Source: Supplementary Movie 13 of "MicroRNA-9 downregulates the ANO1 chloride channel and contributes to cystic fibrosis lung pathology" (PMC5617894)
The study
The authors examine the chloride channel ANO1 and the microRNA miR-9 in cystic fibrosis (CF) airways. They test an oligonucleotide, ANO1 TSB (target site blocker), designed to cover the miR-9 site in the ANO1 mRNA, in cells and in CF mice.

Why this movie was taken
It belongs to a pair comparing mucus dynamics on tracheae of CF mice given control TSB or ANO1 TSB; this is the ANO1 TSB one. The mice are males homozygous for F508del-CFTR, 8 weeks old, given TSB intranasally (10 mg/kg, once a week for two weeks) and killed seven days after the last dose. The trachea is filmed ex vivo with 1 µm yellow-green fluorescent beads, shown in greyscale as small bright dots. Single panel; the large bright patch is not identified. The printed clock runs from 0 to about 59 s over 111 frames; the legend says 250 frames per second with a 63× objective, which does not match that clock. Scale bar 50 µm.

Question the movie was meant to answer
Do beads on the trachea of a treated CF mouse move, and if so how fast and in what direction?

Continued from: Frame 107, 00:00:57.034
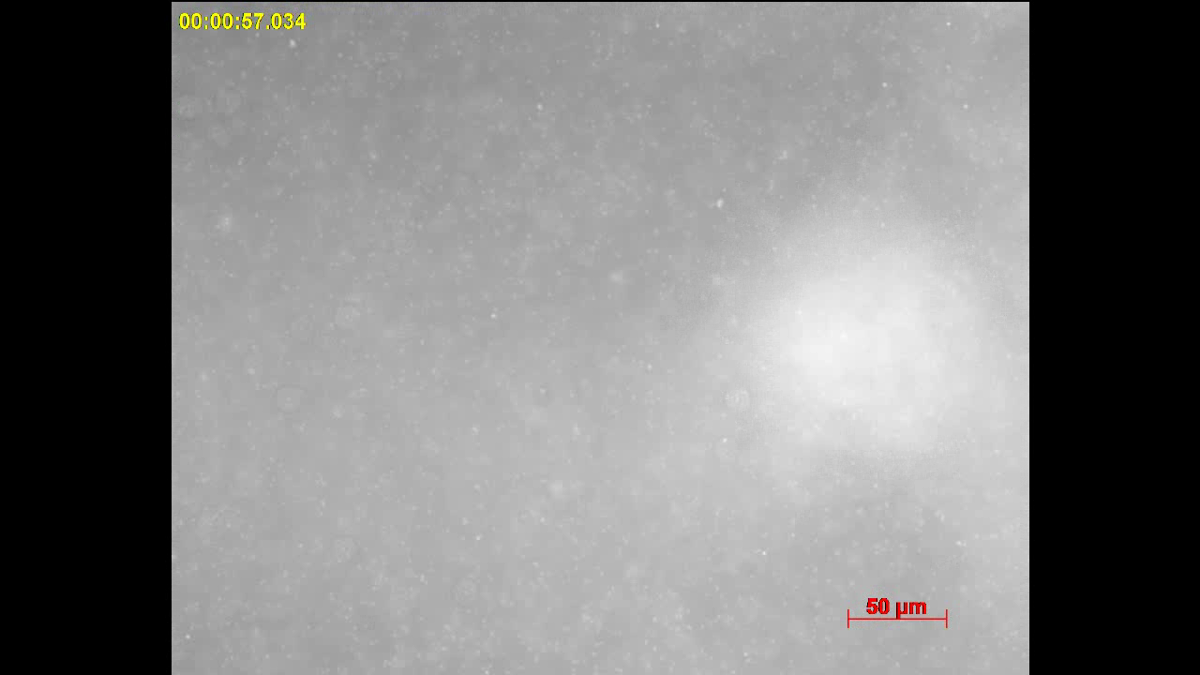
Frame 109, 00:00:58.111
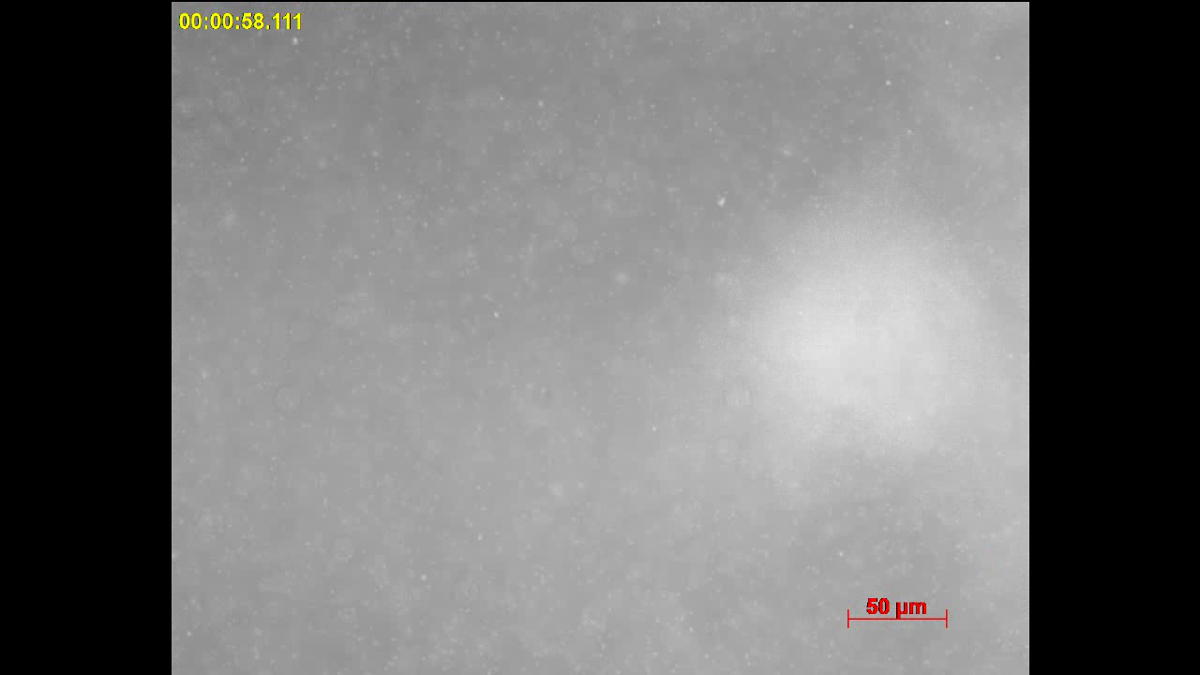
The liquid or mucus over the epithelium is probably still drifting slowly as the film nears its end, with no reversal or late burst. Beads in mid-field and beside the glow advance about 1.5 to 2 µm, several upper beads also about 1.5 to 2 µm, and one below the glow about 2 µm, or roughly 1.4 to 2 µm/s by the printed clock. Diffusion in water alone could give about 1.5 µm, so the common heading identifies this as drift. A blurred bead and its sharp neighbours move at similar rates, again suggesting that material at more than one depth travels together.

One upper bead barely moves, but one step cannot show that it is held. Single lower beads no longer all turn clearly toward the lower edge, as diffusion would allow over so short a step, but the lower strip as a whole, most plainly its middle, still does.

Several sharp spots near the glow disappear as the whole field dims, which is not evidence of clearance. Slow transport is visible in this treated trachea, but neither its motor nor a contribution from ANO1 is.

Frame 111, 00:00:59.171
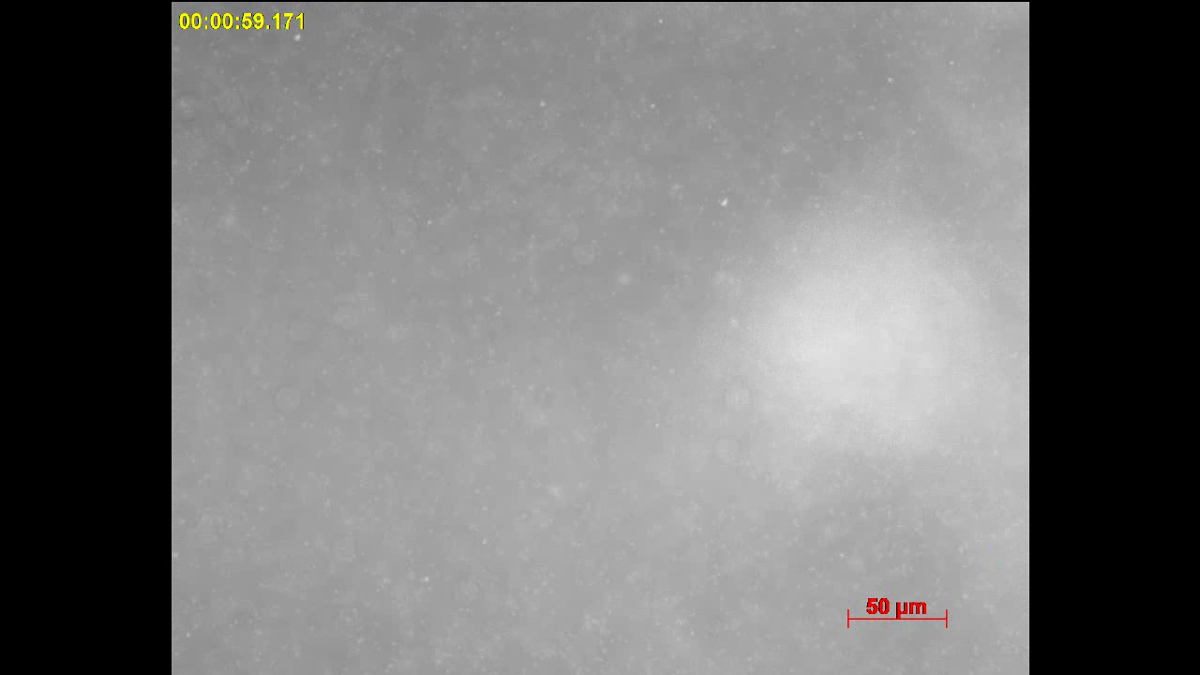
The liquid or mucus over the epithelium ends the film with its slow drift still running. The mid-field bead, the bright bead above the glow and the blurred bead between them each advance about 1 to 1.5 µm. Two lower beads advance about 2 to 3 µm, and the bead below the glow less than 2 µm, or roughly 1 to 3 µm/s for most beads by the printed clock. Taken over all followed beads this last step is about a quarter shorter than usual, but single steps earlier in the film were shorter still, so it does not establish a slowdown. Diffusion alone could give about 1.5 µm, so the shared heading still identifies the drift.

The two lower beads, well away from the glow, again veer toward the lower edge, as that whole strip has done throughout.

Over the minute, this treated CF trachea carries beads continuously and coherently, though slowly, in one smoothly spreading stream. Weak ciliary pumping, resistant mucus or bath flow could each contribute; judging ANO1's part needs a comparison with control tissue filmed on a known clock and scale.

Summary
The tracheal epithelium clears itself when cilia, beating in liquid hydrated by chloride secretion, push mucus toward the larynx. F508del-CFTR impairs that secretion, and extra ANO1 should partly replace it. Neither cilia nor ANO1 is visible here; beads report only how the liquid or mucus moves. At 0 s they are scattered, with no obvious raft or strand gathering them, and a shared drift is already running in the first images. It continues to 59 s at mostly 1 to 2 µm/s by the printed clock, with the same regional pattern throughout and no sustained stall, reversal or change of pace. Between 41 and 59 s a mid-field bead travels about 29 µm, far beyond diffusion in water, while the fixed rings and glow exclude sliding of the whole trachea. Headings fan out from the upper edge to the lower edge, and upper beads (about 1.6 to 2.0 µm/s) outpace those below the glow (about 0.5 to 1.0). Fine beads fade and return with field-wide image changes, so their counts do not measure clearance.

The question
Partly answered. Beads on this treated CF trachea move, and the drift is directed: toward the glow, veering to the upper edge over the upper and middle field and to the lower edge along the whole lower strip. The longer intervals ending at 35.510 and 55.973 s show it best. Averaged over many steps, speeds run from about 0.5 to 2.4 µm/s; higher single-step values are largely diffusion. The beads' random jitter, about 1.1 µm per second, is close to the 1.3 µm expected for 1 µm beads in water, so the printed clock is probably near the truth; at 250 frames per second the jitter would be roughly a hundred times too strong. Distances rest on the printed bar, which implies a field about 430 µm wide, large for a 63× objective. Excised wild-type mouse tracheae carry particles at about 40 to 47 µm/s [PMC2654158, PMC8008965], so this is slow. In the companion control movie beads also drift, in curving streams beside nearly still areas. Drift alone is therefore not a treatment effect, and because that movie prints no clock or scale bar, the speeds cannot be compared. The larynx's direction, the driving force and any ANO1 effect remain unknown.

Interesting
First, the flow is one smooth, spreading stream: headings turn gradually, with no patchiness beyond about 0.1 µm/s, and the visible layer spreads by about 0.6% per second. Spreading liquid must thin or be fed from another depth, so a bulk or recirculating flow above the epithelium is at least as likely as local ciliary pumping. Only about 40% of the mouse tracheal surface is ciliated [PMC8959816], so flow close to the cilia might be patchier. I am confident of the pattern, not the cause. Map ciliary beat and bead paths in the same field, then repeat with cilia arrested.

Second, sharp and blurred beads, probably at different depths, move at similar rates. The layer could travel as a plug, as cohesive mucus might, or bulk liquid could flow above the epithelium. Confidence is moderate to low, because depth was not measured. Depth-resolved tracking with labelled mucus would separate these.

Third, the beads jitter nearly as freely as in water, show no sustained recoil and average out to a common local drift. This suggests that most sit in thin liquid, not in an elastic gel, so the film may report the liquid above the mucus more than the mucus itself. Confidence is moderate, since position error adds to the jitter and fresh images come about once a second. Fast bead tracking with cilia arrested, in control and treated tissue, would measure mucus viscoelasticity.

